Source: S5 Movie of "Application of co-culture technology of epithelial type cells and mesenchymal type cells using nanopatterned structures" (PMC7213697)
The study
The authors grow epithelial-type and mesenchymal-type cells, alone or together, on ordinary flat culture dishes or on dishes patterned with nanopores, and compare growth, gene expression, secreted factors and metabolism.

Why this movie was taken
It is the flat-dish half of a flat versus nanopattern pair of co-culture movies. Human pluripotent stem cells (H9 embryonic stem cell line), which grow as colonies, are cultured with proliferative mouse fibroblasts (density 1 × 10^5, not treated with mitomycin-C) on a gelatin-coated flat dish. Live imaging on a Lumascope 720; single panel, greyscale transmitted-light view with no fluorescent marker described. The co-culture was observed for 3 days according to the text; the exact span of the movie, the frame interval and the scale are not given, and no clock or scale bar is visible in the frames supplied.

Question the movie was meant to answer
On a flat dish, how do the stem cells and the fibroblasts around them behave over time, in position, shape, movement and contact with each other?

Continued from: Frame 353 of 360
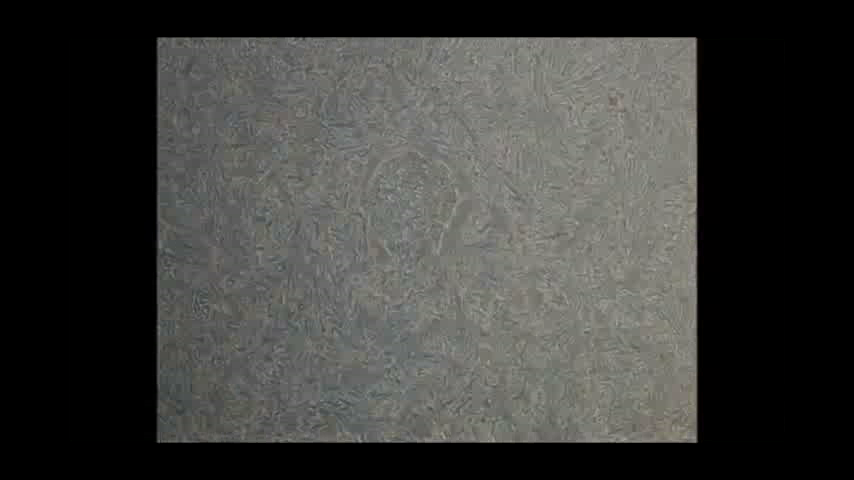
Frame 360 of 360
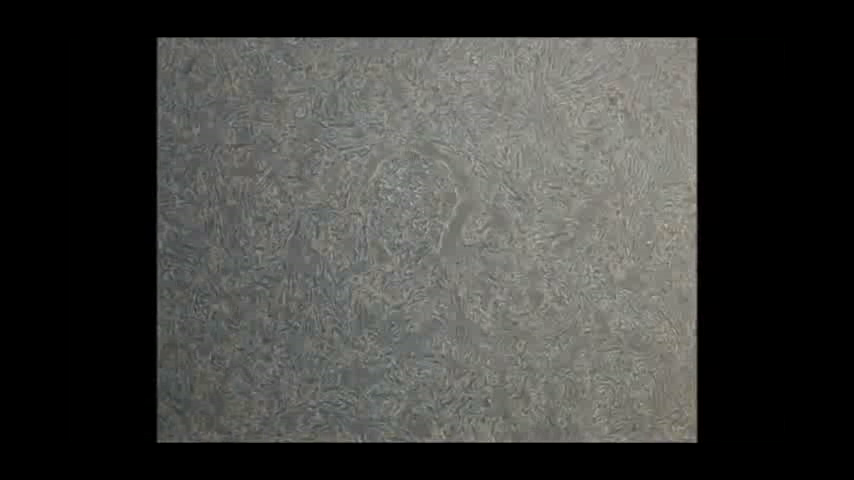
The stem cell colony ends the movie as a compact, cohesive mound, separated from the fibroblasts packed around its upper part. Nothing moves measurably in this interval. In the last step the smooth strip beside the lower flank becomes clearer and seems to run farther up around the colony's shoulder, but the colony's edge and the fibroblasts facing it stay where they were. The strip was already this wide; image detail has only refreshed, so this is no further separation.

The bright specks in the colony's upper part return as soon as detail improves, which confirms that their fading was optical. They could still be piled-up, rounded or dying stem cells.

Some fibroblasts fanning from that flank are harder to trace, while most patches farther out keep their orientation. Over the movie, segregation outlasts everything else. The colony first holds, then grows by about 40 per cent from its smallest extent, stalls as the fibroblasts around it come to rest, and finally contracts by about 30 per cent, which undoes nearly all of that growth. Crowding by dividing fibroblasts probably explains their arrest and may have limited the colony, but the retraction itself comes from the colony.

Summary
The stem cells live as one cohesive epithelial island, and the mouse fibroblasts form a crowded, aligned layer around it; neighbour contact and the colony's edge probably steer them. At frame 1 the colony is a smooth, finely grained sheet with fibroblasts curved along part of its border. Up to about frame 130 the fibroblasts rearrange completely within about a dozen frames, yet aligned cells nearly encircle the colony (frame 40) and its border is repeatedly remodelled. From about frame 75 to 165 the colony grows by roughly 40 per cent in area. Between about frames 130 and 180 the fibroblasts come to rest in longer streams that bend around it, and they stay almost fixed to the end; the colony's size then stalls. By frame 289 its interior is coarse and speckled. From about frame 275 to 325 it contracts by about 30 per cent, leaving a rimmed mound and a smooth strip between it and the stationary fibroblasts, which lasts to frame 360. Frame interval and scale are unknown, so no speeds can be given.

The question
The movie answers this largely for one colony. On the flat dish the two populations stay segregated and the colony stays in place. Fibroblasts first move freely and align along the colony's edge, then pack, stream around it and stop (frames 40, 133, 178, 224). The colony grows for a time, stalls, and then retracts from the fibroblasts, so late contact is lost over its top and flanks (frames 165, 270, 334). The fibroblasts do not push it in, because they do not move as it shrinks. Possible fibroblast movement over or under the lower margin is unresolved, and division, death and pluripotency cannot be judged. In the companion nanopattern movie (S6) the fibroblasts also come to rest, but relatively later, and the colony roughly doubles in area without retracting. One colony per dish and unknown timing cannot show that the surface causes this difference.

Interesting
1. The colony contracts as a whole after its neighbours have stopped (frames 275–325). Its own actomyosin tension may overcome attachment, or failing cells may let go of the dish. I am confident that the colony moves and the fibroblasts do not, unsure why. Inhibiting myosin, strengthening the coating, and labelling actin and focal adhesions would separate these.

2. The fibroblasts pass from constant exchange to near-complete arrest (frames 130–180). Crowding and contact inhibition are likely, while spent medium or deposited matrix could contribute. I am sure of the arrest, since fibroblasts away from the colony show it too. Lower seeding density, mitomycin treatment or fresh medium at that time would test it, with nuclei counted.

3. The colony stops growing soon after the fibroblasts stop, and its interior then coarsens and becomes speckled (frames 165–360). Stationary fibroblasts may confine it until stem cells pile up, die or differentiate, but both could also be running out of nutrients. I am fairly sure of the order, and the link is a guess. Confocal stacks with human-specific nuclear, OCT4 and cleaved caspase-3 staining, and removal of fibroblasts beside one flank, would test it.

